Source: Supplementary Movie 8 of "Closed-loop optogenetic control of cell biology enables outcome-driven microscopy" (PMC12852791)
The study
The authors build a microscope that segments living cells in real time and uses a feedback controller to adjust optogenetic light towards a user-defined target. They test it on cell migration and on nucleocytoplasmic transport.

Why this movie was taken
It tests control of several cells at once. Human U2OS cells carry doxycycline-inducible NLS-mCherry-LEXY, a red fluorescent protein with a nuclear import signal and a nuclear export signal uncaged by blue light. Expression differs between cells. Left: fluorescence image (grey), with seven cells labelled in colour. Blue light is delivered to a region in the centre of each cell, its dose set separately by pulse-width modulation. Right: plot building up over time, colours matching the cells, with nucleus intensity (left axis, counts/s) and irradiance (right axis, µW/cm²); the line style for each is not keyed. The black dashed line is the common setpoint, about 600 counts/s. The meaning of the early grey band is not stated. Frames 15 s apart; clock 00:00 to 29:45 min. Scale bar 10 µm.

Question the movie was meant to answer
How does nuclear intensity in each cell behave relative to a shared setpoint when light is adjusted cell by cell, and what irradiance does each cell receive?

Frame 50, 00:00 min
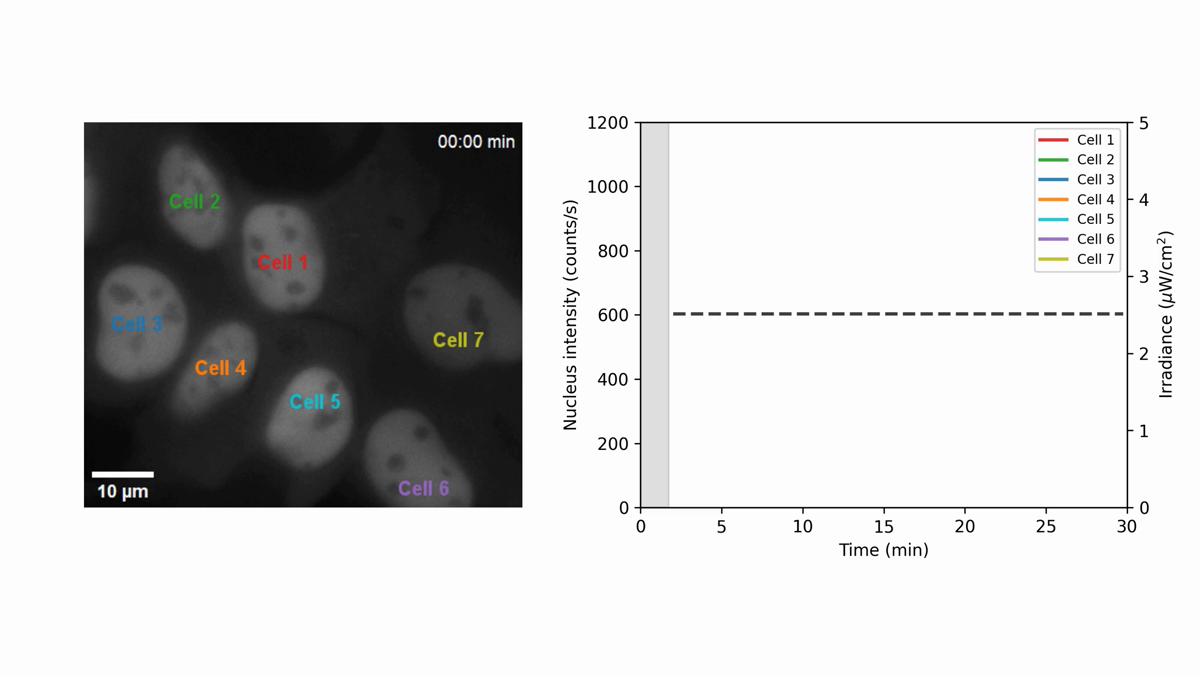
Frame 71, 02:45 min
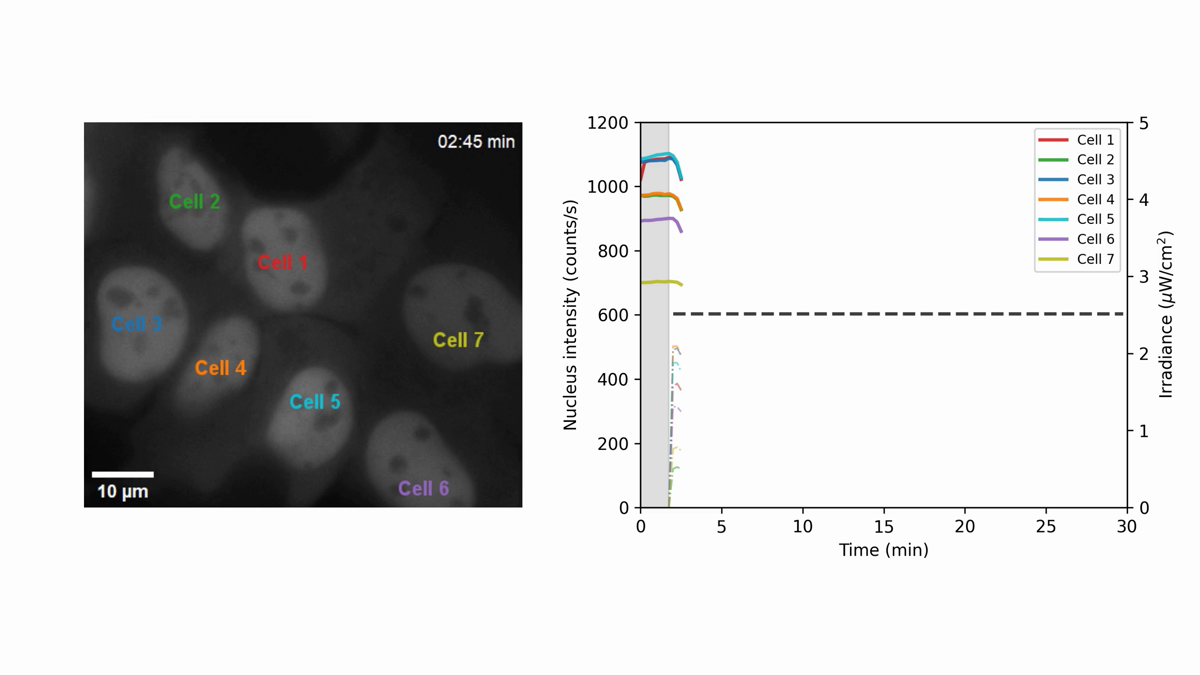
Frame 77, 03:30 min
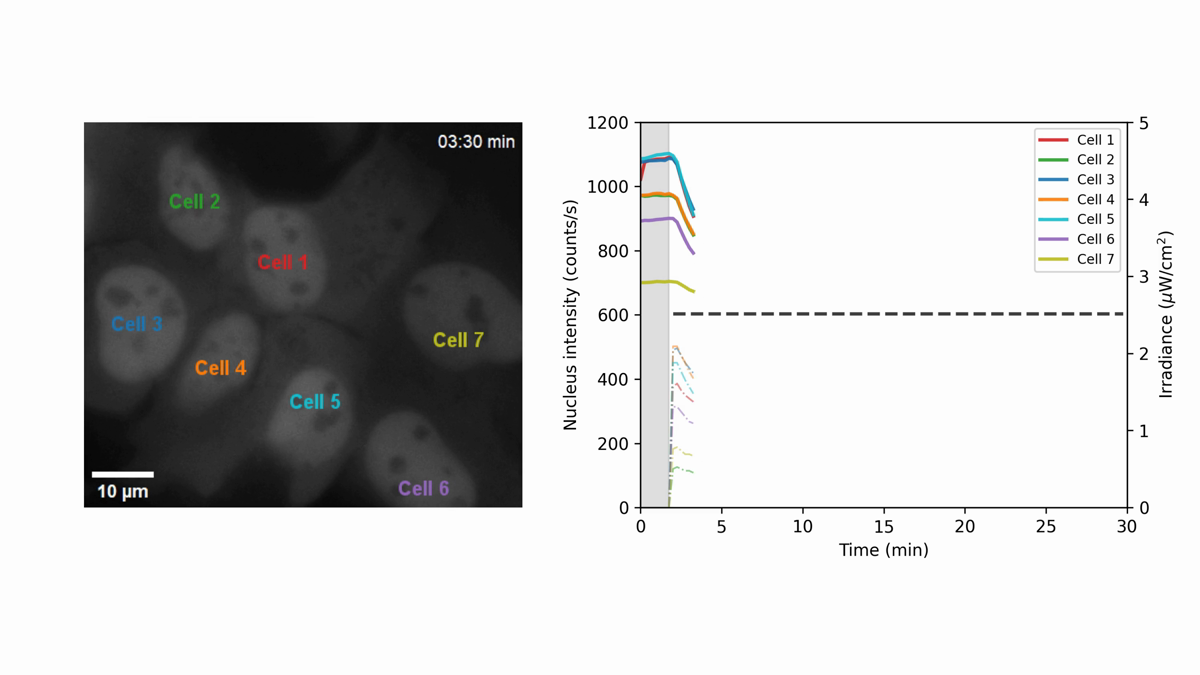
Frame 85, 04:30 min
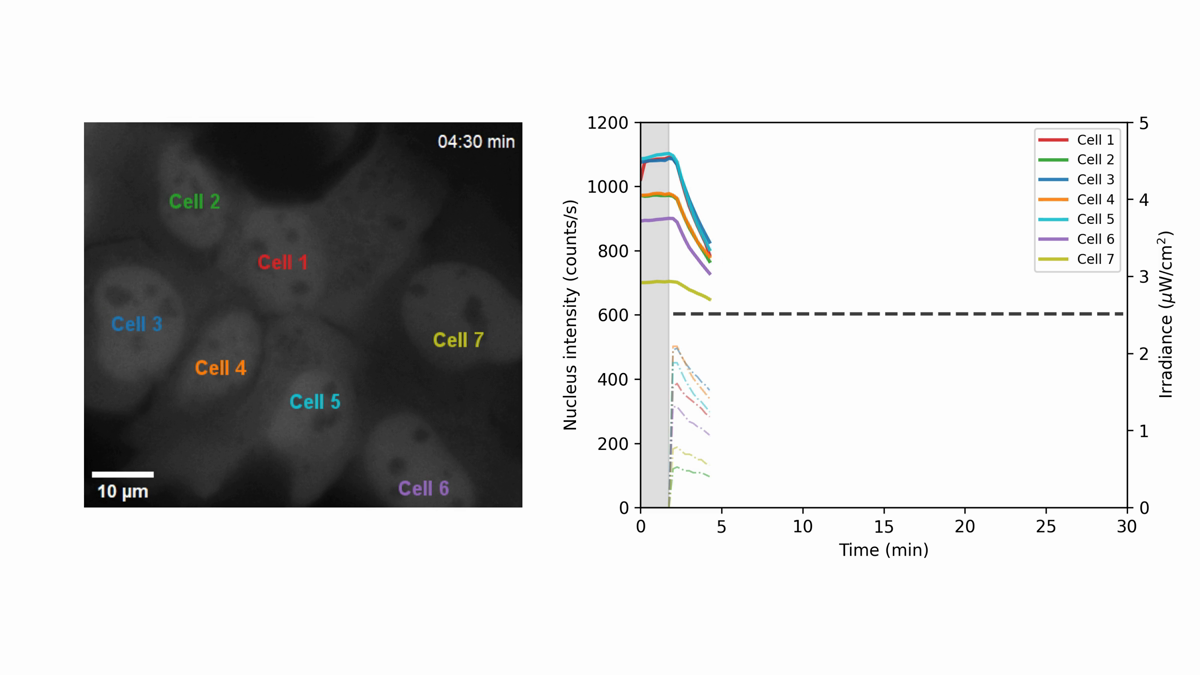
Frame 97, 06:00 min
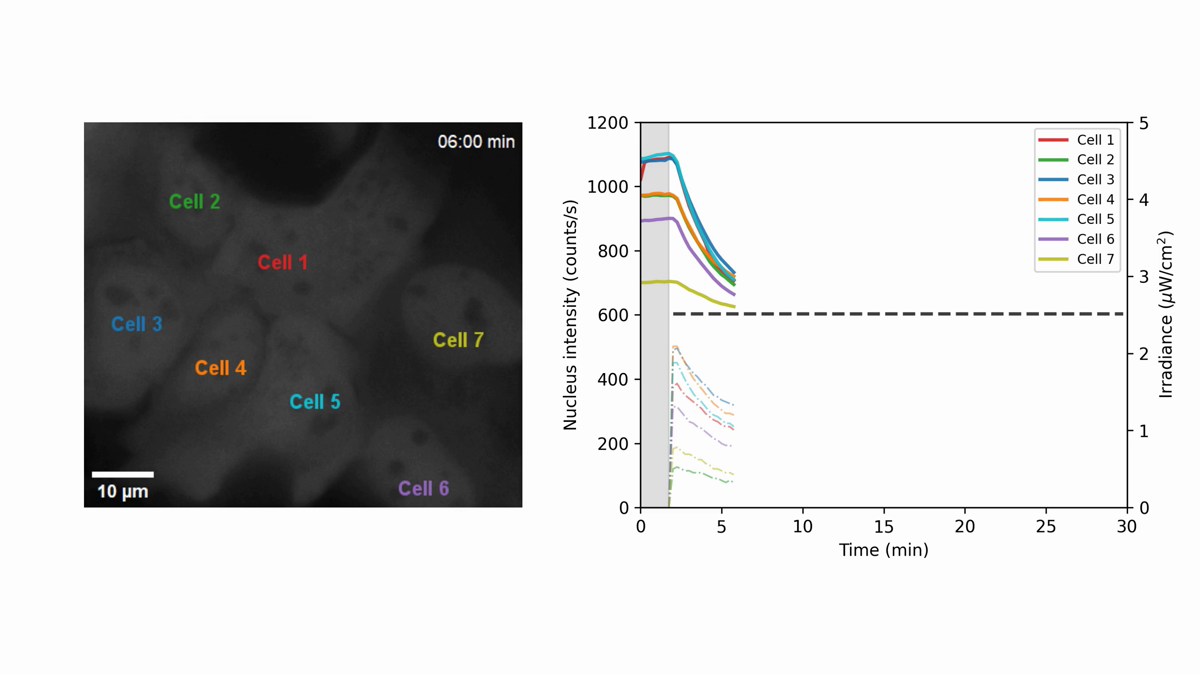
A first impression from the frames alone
Starting doses do not follow distance from the setpoint, yet the fractional error falls on nearly one time course. Seen: cells 2 and 4 start at almost the same nuclear level (about 970 counts/s), but at light onset cell 2 gets about 0.5 and cell 4 about 2 µW/cm². Cell 7 is only about 100 counts/s above target, yet starts with slightly more light than cell 2. These differences exist before any nucleus has responded. From the values in the notes, about 45-50% of the starting error remains at 04:30 in cells 3, 6 and 7, and about 25-28% at 06:00 in cells 3 and 7, despite very different light. Inference: one shared gain acting on the error cannot explain the starting doses. Either each cell had a pre-calibrated gain or baseline, or reported irradiance is not what the nucleus receives (illuminated area, stray light). The shared time course could come from such calibration, or from a dose-insensitive step such as pore transport or LOV2 cycling. If calibration explains it, the fivefold final dose range partly reflects a prior assignment rather than what feedback discovered.

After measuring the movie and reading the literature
Starting light differs fourfold between equally bright cells
In one movie of seven cells steered to the same nuclear brightness, starting light did not simply match distance from target and went closely with the light each cell ended on, which fits controller settings specific to each cell, although those settings could not be read.

The tests that would settle the cause could not be run: the controller settings, source data and code were out of reach, and no open-loop or dose-swap movie exists among those supplied. What follows is one movie of seven cells.

When blue light comes on, LEXY leaves the nucleus by uncaged export while import returns it. A shared target therefore asks each cell for a different fractional depletion. The first reader noticed that starting light did not track distance from target, yet fractional errors shrank together. Both are there. At the first lit point cell 2 received 0.52 and cell 4 2.09 µW/cm², with starting errors of 364 and 370 counts/s. Dose per count of error spans 5.4-fold over seven cells, but only 1.7-fold without cells 2 and 7. The error left at 04:30 was 0.35-0.44 in all seven. Rates vary by 9% and doses by 41%; a dose effect is not excluded (p = 0.16), and a raw-pixel fit makes cell 7 slower.

Onset dose goes with plateau dose, r = 0.99 in seven cells. This is compatible with prior settings but does not prove them.

A single gain on raw error is excluded. The published law acts on intensity normalised by each cell's calibrated range, so gain per raw count should differ. Calibration alone cannot cover both cells 2 and 4, because their fourfold dose ratio would need a range for cell 2 larger than its own brightness. A baseline plus proportional term fits seven of seven, yet no baseline is published, and proportional-integral control without one does as well or better in two cells and nearly as well in three. The published dark-state gain also fails to predict the onset dose in Movie 7, so I give it little weight.

The shared time course may be slow re-import. Relaxation should scale with starting over final level, which spans only 1.2 to 1.8. But my simulation at the implied import rate runs too fast, and at a slower rate it spreads the cells more than observed, missing cells 2 and 7. I hold this at 45%.

Cell 2 is unexplained: three to six times more light-sensitive than the other six. A cut-off, unlabelled nucleus at the left edge, seemingly in its cytoplasm, dims at a similar rate, but it is five pixels wide, drifts before light in a wider region, and lies next to an area that brightens. The paper's one uncontrolled neighbour kept its nuclear signal.

Fig. 4b already plots these traces and its legend says doses differ. What is left is a caveat: the final dose range should not be read as found by feedback alone until the settings are checked. I score it low.

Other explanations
1. One shared gain on raw error (under 3%): excluded by 7-cell dose/error values.

2. Published gain-scheduled PID with integral and no baseline (about 30%): comparable fits in 5 of 7 cells. Against: cell 4's lasting offset under nearly flat light, and cells 1 and 4 (R2 0.82, 0.76 against 0.95, 0.93 with a baseline).

3. Reported irradiance is not the effective dose, mainly for cell 2 (about 25%, compatible with part A). For: apparent sensitivity 3.0 in cell 2, 0.47-0.89 in the other 6. One unlabelled left-edge nucleus, apparently in cytoplasm continuous with cell 2, falls from 83 to 51-53 at 0.39 /min. Against: a 5-pixel sliver; a wider region already drifts 77 to 74 before light; the area just above it brightens 42 to 80, so movement or haze contributes; it may be lit off-crop. The paper's one uncontrolled neighbour in Supplementary Fig. 6d kept its ratio.

4. Real difference in cell 2's sensitivity or geometry (about 45% for cell 2). The paper shows wide variation in export rate. Not separable from rival 3 here.

5. A step blind to dose, such as pore transport or LOV2 cycling, sets the speed (about 15%). Against: early loss varies 3.8-12.9 %/min. For: early loss against onset dose is weak (r = 0.62, p = 0.14; 0.78, p = 0.07 without cell 2), and cells 2 and 4 lose 9.3 and 9.5 %/min at a fourfold different dose. A sensitivity difference in cell 2 would do the same.

6. Plotting or label swap (about 5%): Fig. 4b shows the same colours and doses, though both could share one source error.

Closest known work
Nearest, opened: PMC12852791 (source). Same traces and the per-cell normalisation. Left as new: only the comparison of onset dose with error and with plateau dose, and cell 2 as an outlier, in one movie of seven cells.

PMC4748110 (LEXY, passages opened): same NLS-mCherry-LEXY reporter and spatially confined activation; fixed pulses in the passages read, no per-cell feedback dose seen.

Not opened, abstracts only: PMC5688142 (optogenetic expression control of single E. coli), PMC8387026 (iLEXY in embryos), PMC9213687 (feedback platform review).

Five literature searches found no paper making this comparison; they match titles and abstracts only.

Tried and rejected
- Automatic tracking of overlapping traces failed for irradiance of cells 3-5 and nuclei of cells 1-2; replaced by a check classification with filtering. Cell 3 irradiance stays sparse.
- One raw gain, and pure proportional control: fitted, rejected.
- Published gain of 3 as a test of calibration: weakened by Movie 7's onset dose.
- Import-limited model with one rate: does not reproduce all seven cells.
- Plateau dose explained by required depletion alone: r = 0.60, p = 0.15; 0.77, p = 0.07 without cell 2.
- Label swap: not found in Fig. 4b.
- Bleaching or lamp change: not measured separately; nuclei flat before light, background steady, cytoplasm brightens as nuclei dim.

